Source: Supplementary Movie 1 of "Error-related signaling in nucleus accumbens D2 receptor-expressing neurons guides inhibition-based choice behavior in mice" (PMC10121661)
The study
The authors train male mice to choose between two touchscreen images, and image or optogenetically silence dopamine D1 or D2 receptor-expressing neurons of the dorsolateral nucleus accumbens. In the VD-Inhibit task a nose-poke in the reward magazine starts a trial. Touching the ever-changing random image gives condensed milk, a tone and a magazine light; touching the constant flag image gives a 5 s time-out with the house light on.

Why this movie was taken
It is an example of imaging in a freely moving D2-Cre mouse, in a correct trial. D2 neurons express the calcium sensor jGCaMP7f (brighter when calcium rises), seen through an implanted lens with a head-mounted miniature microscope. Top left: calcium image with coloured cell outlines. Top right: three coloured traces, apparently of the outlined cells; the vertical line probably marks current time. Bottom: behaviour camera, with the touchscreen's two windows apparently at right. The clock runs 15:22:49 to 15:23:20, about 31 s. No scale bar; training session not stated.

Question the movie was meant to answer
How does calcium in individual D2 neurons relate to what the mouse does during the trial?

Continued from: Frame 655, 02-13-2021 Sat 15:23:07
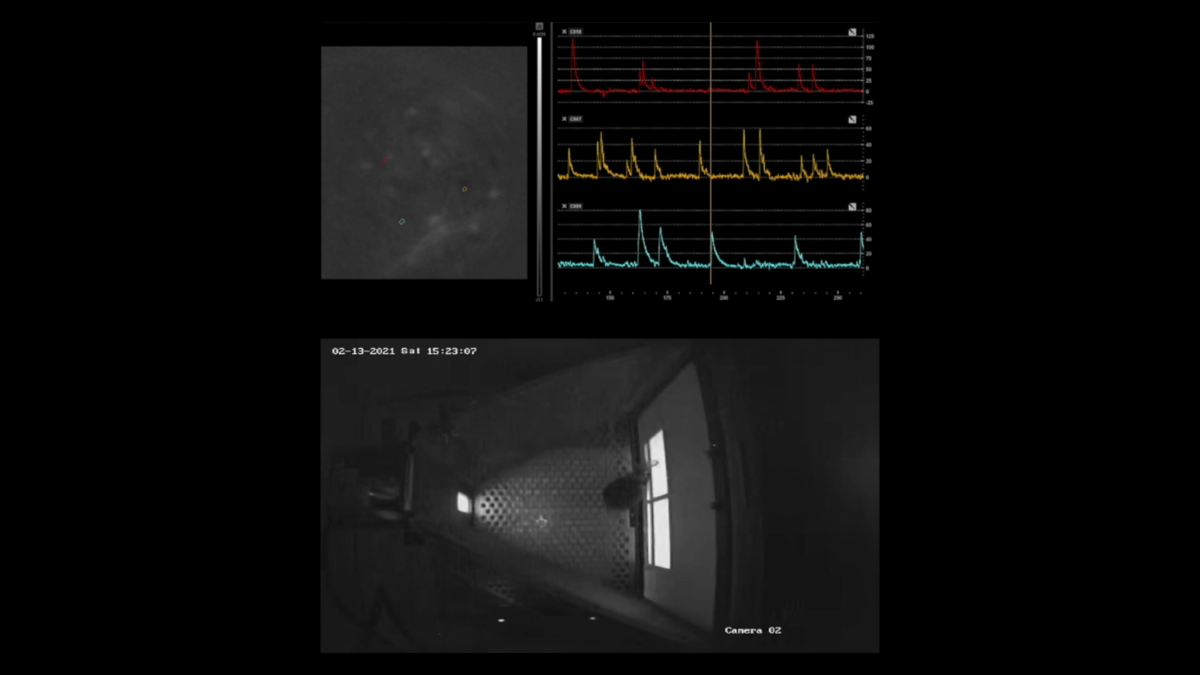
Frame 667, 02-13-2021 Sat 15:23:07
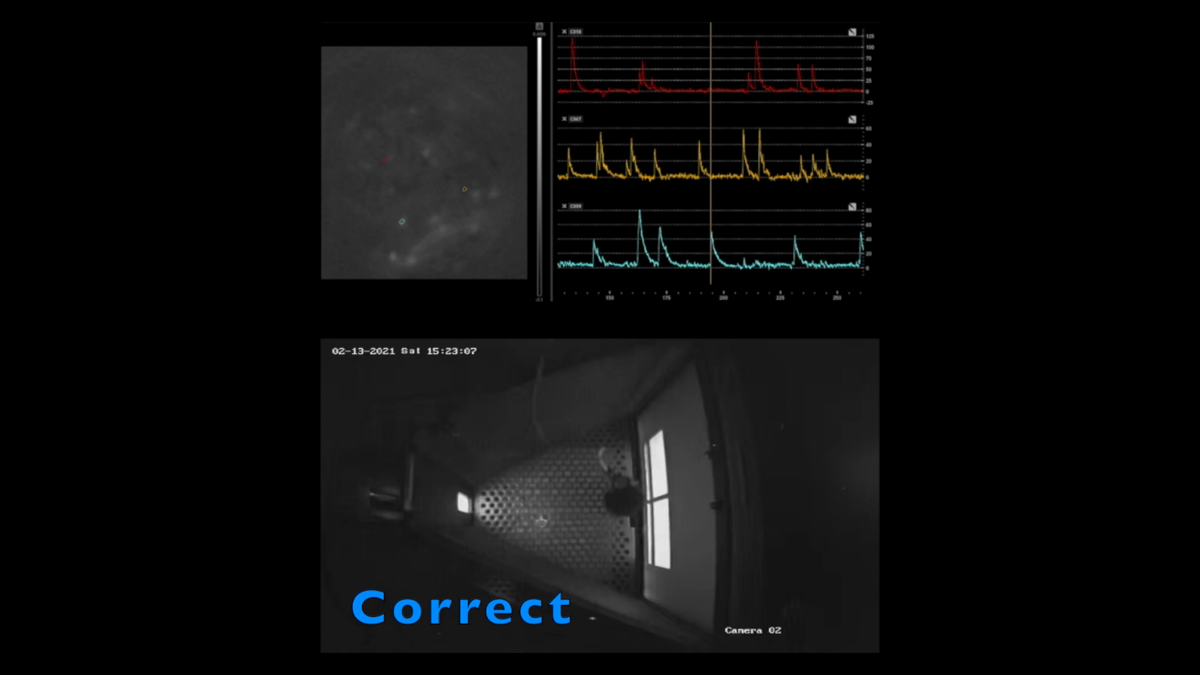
The choice is over and was correct: the authors' "Correct" label confirms that the lamp at the far end signals reward. The mouse pulls its head back from the window within the same clock second and points it sideways along the screen, its body still beside the window, so it is disengaging from the image but has not yet turned toward the magazine.

Activity shifts within the D2 population during this withdrawal. Cells on one side of the curved structure dim, while spots at its other end brighten, probably one subset losing its drive as another gains it. The third outlined neuron starts to rise about a fifth of a second after the lamp comes on and is already about halfway to its peak, while the other two stay at baseline. So short a lag leaves the touch and the withdrawal as candidates alongside the tone and light, and these overlap too closely to separate. Milk consumption cannot explain it, since the mouse is still beside the screen. Head movement may shift focus, so the weaker changes remain uncertain.

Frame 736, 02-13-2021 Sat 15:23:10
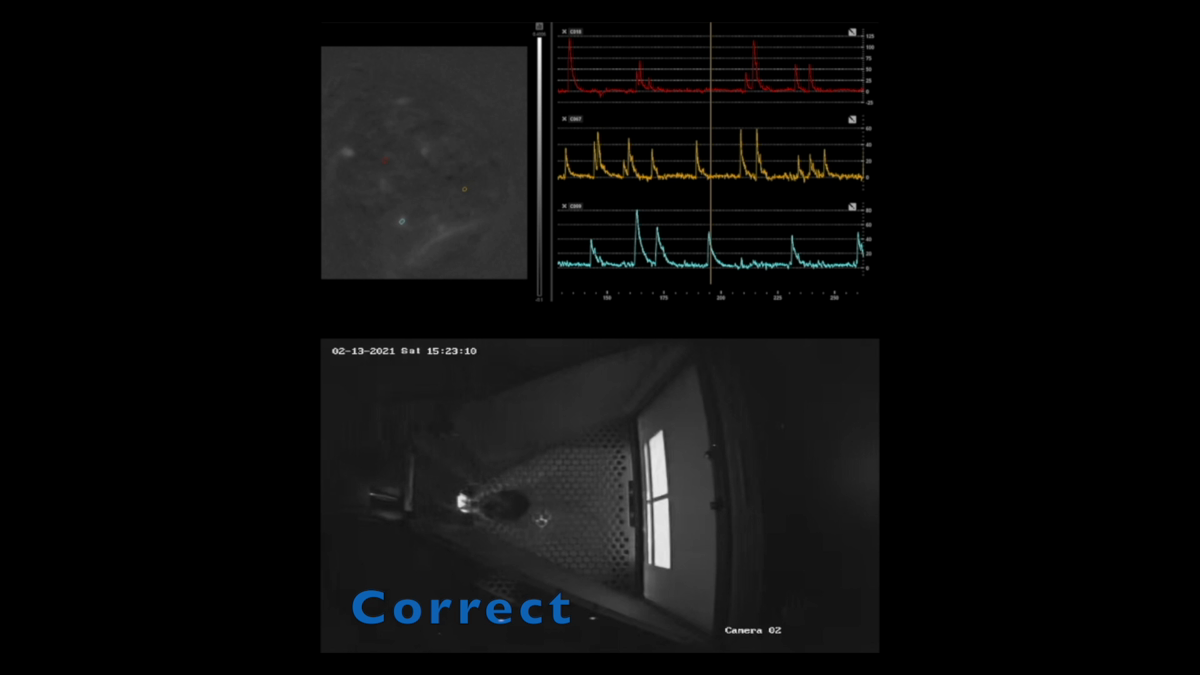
A scattered group of D2 neurons, now including the third outlined cell, bursts after the correct touch and largely subsides before the mouse collects its reward. The third neuron and several separate cells are brightest around 15:23:08, while the mouse stays beside the screen with its body nearly still. Most fade as it turns at 15:23:09 and runs to the lit magazine, its head arriving by 15:23:10. The turn comes about a second after the peak, so turning is a weak explanation for this burst. Input about the touch or the tone and light seems likelier, though preparation to leave is also possible.

The third neuron's trace is past its peak, and the cell still holds rather more than half its calcium signal, probably as residual calcium is cleared rather than from sustained firing. The first two outlined neurons stay at baseline. As the mouse reaches the magazine, two other cells light up together: a bright one beyond the first neuron, at the place of a cell that was fading when the clip began with the mouse also at the magazine, and a weaker one farther off. They may be tied to arrival or reward expectation; drinking itself cannot be seen.

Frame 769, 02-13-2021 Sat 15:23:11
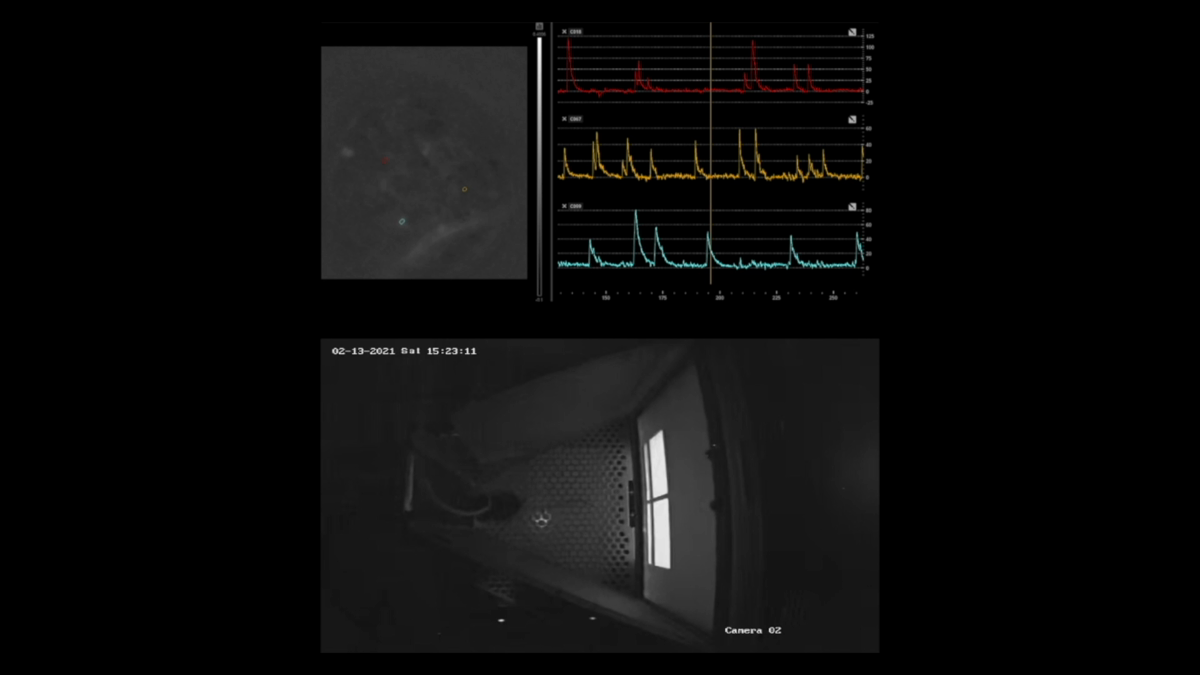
The D2 population quietens as the mouse reaches the reward site, with no new burst among the visible cells. The mouse holds its head at the lit magazine for most of this second. The lamp then goes out, probably because its nose entry was detected, so collection is likely starting, although licking and milk cannot be seen.

The cell beyond the first neuron, which I tentatively linked to arrival, fades while the mouse is still there, so its drive was brief at best. The third neuron continues its decay, consistent with calcium being cleared after the post-choice burst, and the first two stay at baseline. The curved structure stays visible, so focus loss alone is a poor explanation for the fading.

In other studies, many accumbens neurons pause during consumption, but the feeding-related inhibition is attributed mainly to D1 neurons, and feeding has been reported not to modulate D2 neurons (summarised in PMC11805367). Fading glutamate drive once approach and choice are over would therefore fit here at least as well as active suppression by dopamine at D2 receptors, but this movie cannot distinguish them. The lamp-off moment is too recent to judge any response to it.

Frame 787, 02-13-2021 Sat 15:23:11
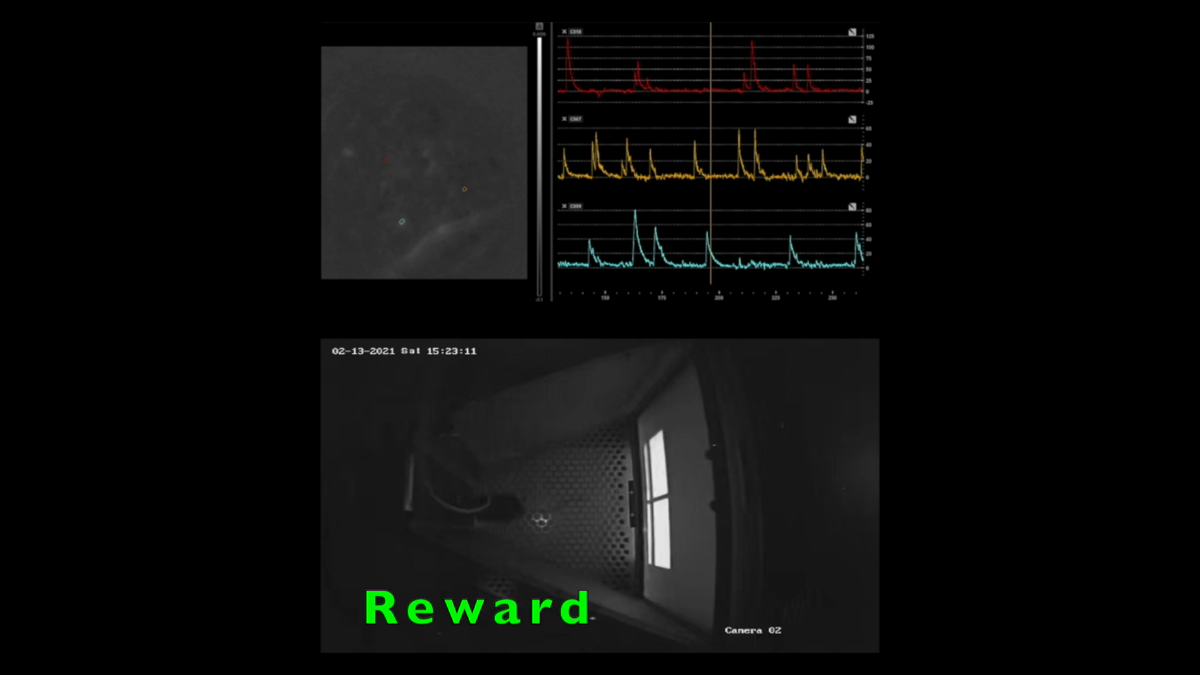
The mouse is now in the reward phase, and the D2 neurons stay quiet. The authors' "Reward" label appears just after the lamp goes out, which supports my reading that nose entry was detected and collection has begun. The mouse keeps its head at the magazine and its body almost still, although licking remains hidden.

No new cell brightens, and the cell beyond the first neuron has sunk to a faint remnant. The third neuron's calcium keeps falling from its post-choice burst, while the first two stay at baseline. Less than a second has passed, so a delayed response in other cells is still possible. For the three outlined neurons, however, the traces already show no clear burst for roughly the next 12 units, so none of them appears to be excited by early collection. That fits weak glutamate drive or active suppression, which low calcium alone cannot distinguish.

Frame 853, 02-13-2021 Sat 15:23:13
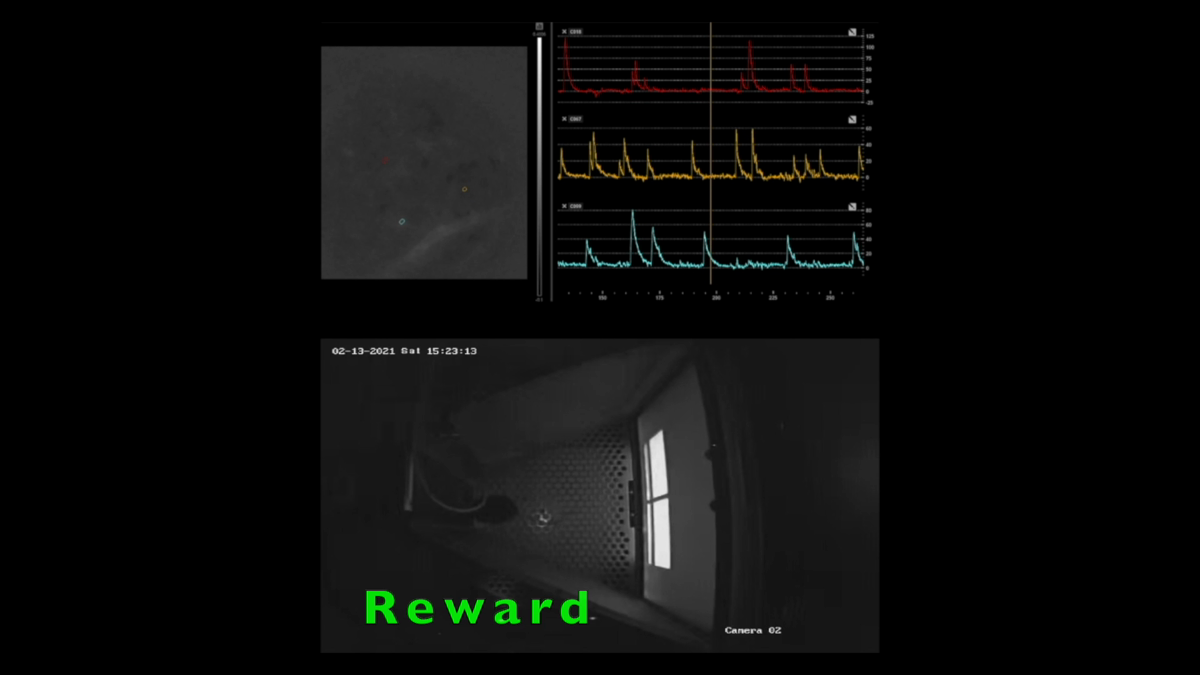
The D2 population settles into its quietest state of the trial while the mouse stays at the magazine, presumably drinking. The remnant beyond the first neuron and the faint central spots sink into the background, while the curved structure stays visible. No cell brightens in their place. Nearly three seconds after the lamp went out, the delayed excitation I left open now looks unlikely among the visible cells.

The third neuron has lost about four fifths of its post-choice signal, and the first two remain at baseline. Its smooth decline, over more than five clock seconds since the peak, fits calcium clearance after a burst, perhaps with a little residual firing, and shows no second rise during collection.

The population was similarly quiet before the cue, when the mouse also stood nearly still at this end. Staying in place, with little new drive from orienting or choosing, could therefore explain the silence as well as reward-specific suppression could. Dopamine acting through D2 receptors remains possible but unmeasured.

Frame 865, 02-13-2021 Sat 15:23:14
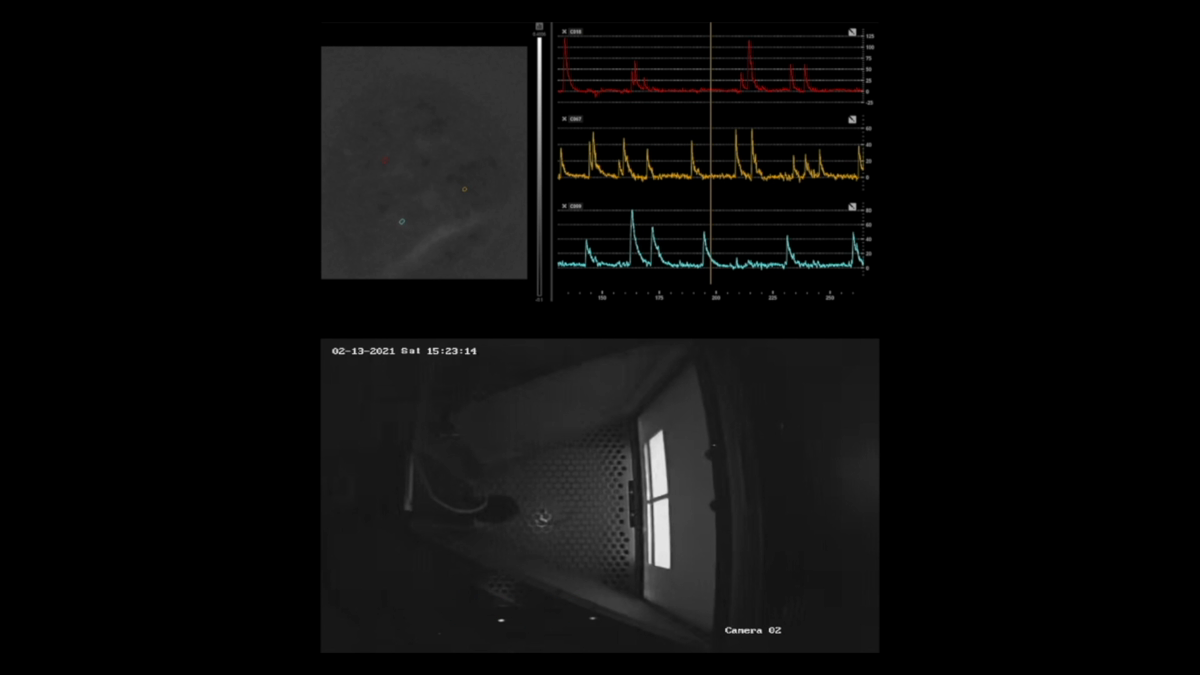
The D2 population stays at its quiet floor while the mouse remains at the magazine, nearly motionless. No cell brightens; the first two outlined neurons lie at baseline, and the third still carries a small tail, about a seventh of its peak, of the slow calcium decay after its post-choice burst. The authors' "Reward" label fades out, but the mouse does not leave, so this is probably the end of the caption rather than of drinking.

The silence is therefore sustained rather than a momentary gap between bursts, which suggests that the convergent input that recruited successive subsets during orienting, inspection and choice is absent or suppressed here. Because the mouse is both still and presumably consuming, immobility and reward remain confounded. Low fluorescence also cannot separate weak glutamate drive from dopamine acting on D2 receptors, or exclude isolated spikes. What the cells do when the mouse withdraws from the magazine would help, since movement would then return without a new choice.

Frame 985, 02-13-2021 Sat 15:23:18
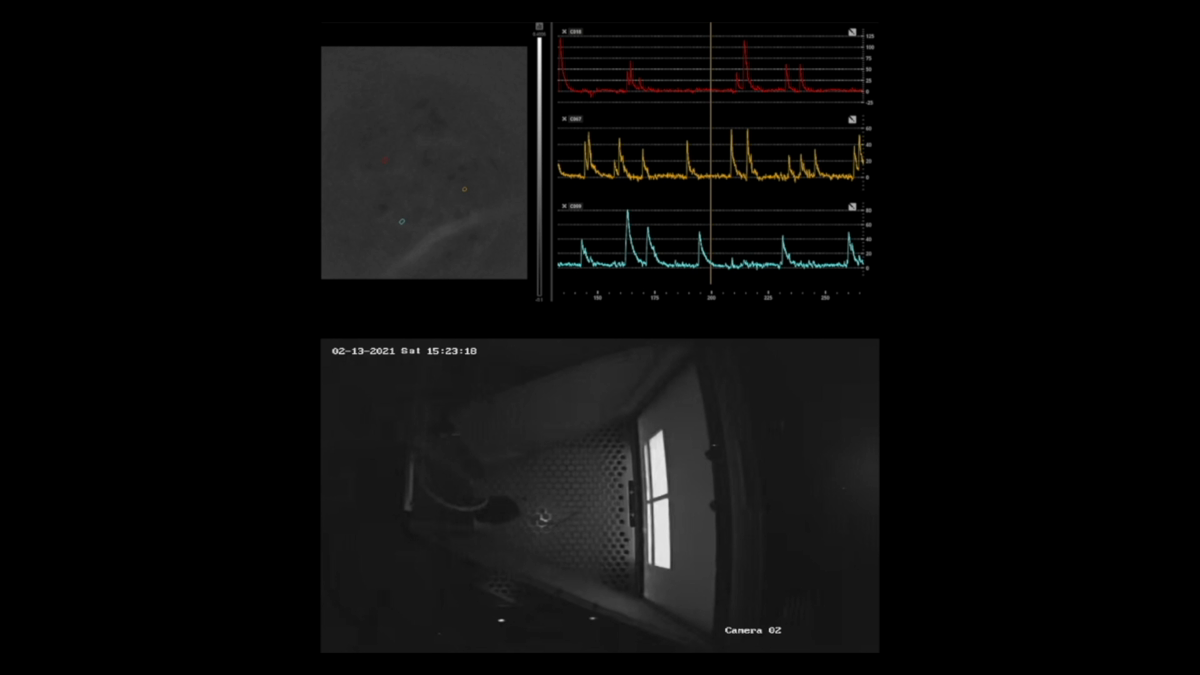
The D2 neurons stay silent for about four more seconds while the mouse keeps its head at the magazine. The third neuron's calcium finishes its return to baseline, so its post-choice burst is over and cleared, and neither the first nor the second neuron fires. No other cell brightens, while the curved structure remains visible.

The mouse is not entirely motionless: its tether shifts gradually, suggesting small head movements, perhaps during drinking or sniffing, although licking is hidden. These movements bring no detectable burst, which fits the idea that the earlier recruitment depended on larger reorientation or choice-related input rather than any head motion. The silence now spans most of the mouse's stay at the magazine, but continued consumption and simply waiting after the milk is gone cannot be told apart, nor can weak glutamate drive from dopamine's action on D2 receptors.

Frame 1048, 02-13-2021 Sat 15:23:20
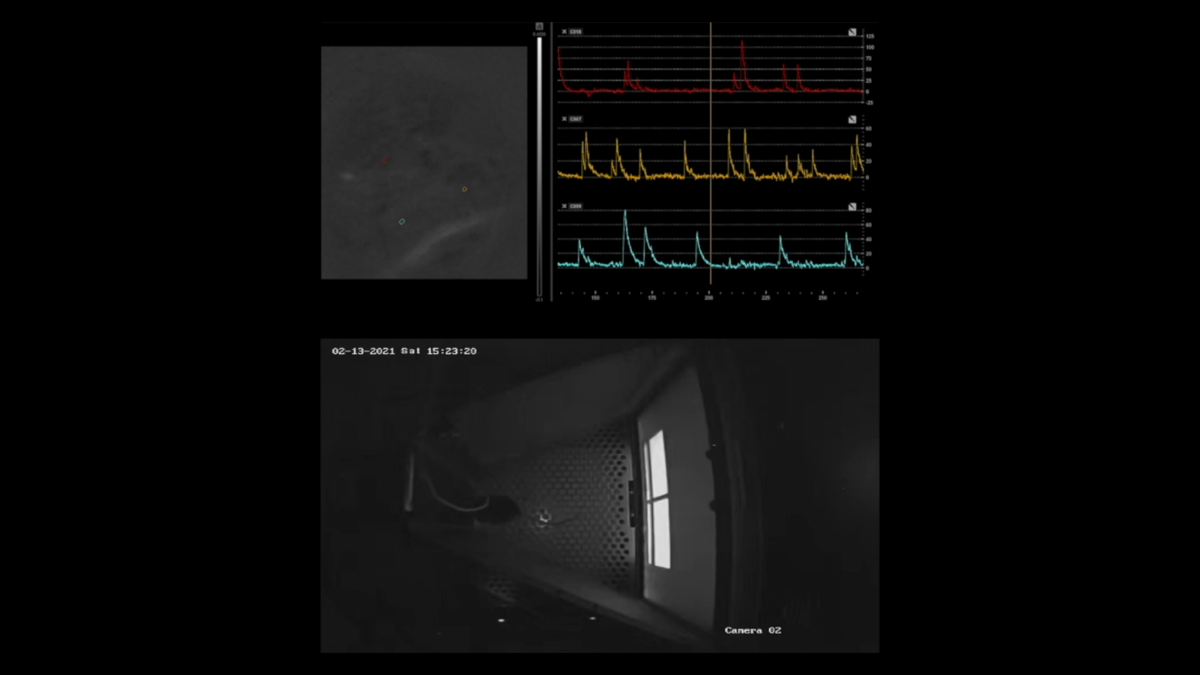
A single D2 neuron breaks the long silence while the mouse is still at the magazine. Beyond the first outlined neuron, away from the other two, one spot appears at 15:23:19, peaks within about a third of a second and has lost about two fifths of its signal by 15:23:20. This looks like a brief burst, with calcium entering quickly and clearing more slowly; a focus shift would hardly brighten one cell alone. It lies clearly apart from the bright cell that lit up when the mouse arrived at the magazine, in tissue that has barely shifted, so it is a different, neighbouring neuron. A faint glow at this same place was fading at the start of the clip, when the mouse also stood at the magazine.

The suppression or lack of drive during reward is therefore not absolute: some cells can still fire. The mouse makes only a small head movement, judging by its tether, and does not withdraw, so the end of drinking, renewed expectation or spontaneous firing are all possible causes. The three outlined neurons stay at baseline. In this one trial, D2 activity clusters around the cue period, approach and choice, and is sparse during collection, though movement and reward remain confounded.

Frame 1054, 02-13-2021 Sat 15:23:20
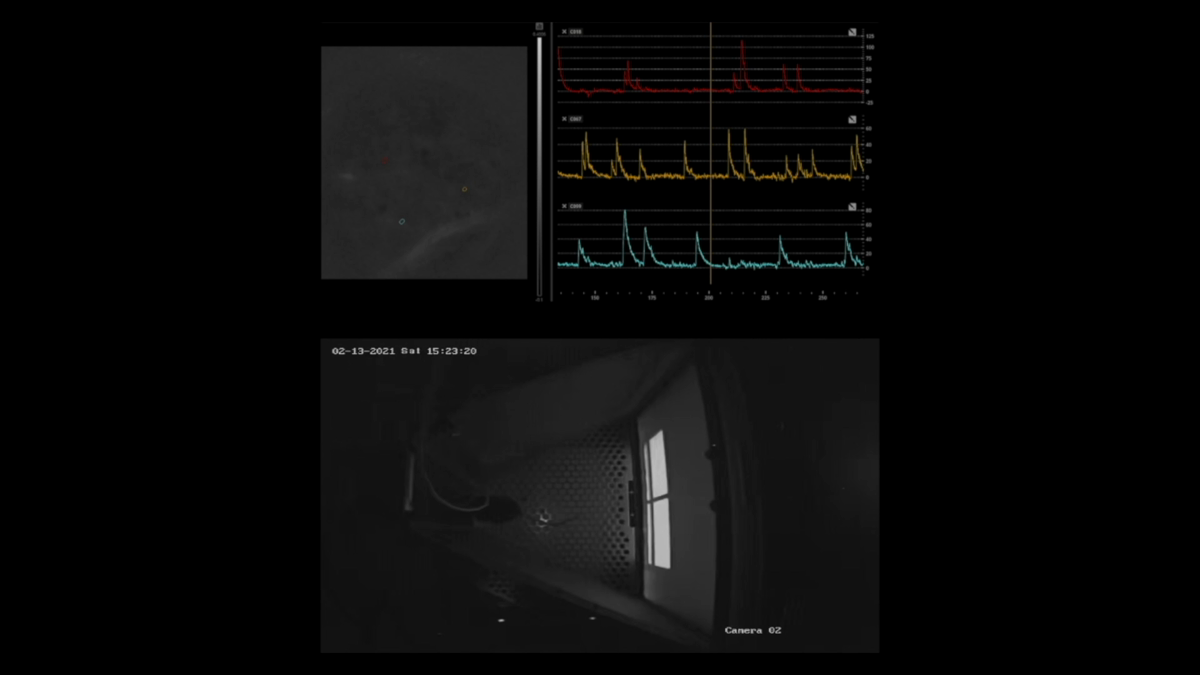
The D2 neurons do not change detectably in this last fraction of a second. The lone active cell beyond the first outlined neuron still stands out from its surroundings, so its calcium has not yet been cleared, and no other cell joins it. Tissue, traces and touchscreen all dim together as the clip fades out, so this latest dimming is not a fall in calcium, unlike the decline seen before the fade began. The three outlined neurons stay at baseline, and the mouse remains at the magazine.

The traces beyond the time line show the second neuron firing again about 8 units later and the first soon after, so their silence during reward is temporary and reversible, probably reflecting the current balance of synaptic drive and inhibition. The behaviour accompanying those bursts is not shown, so whether leaving the magazine or starting a new trial recruits them remains open.

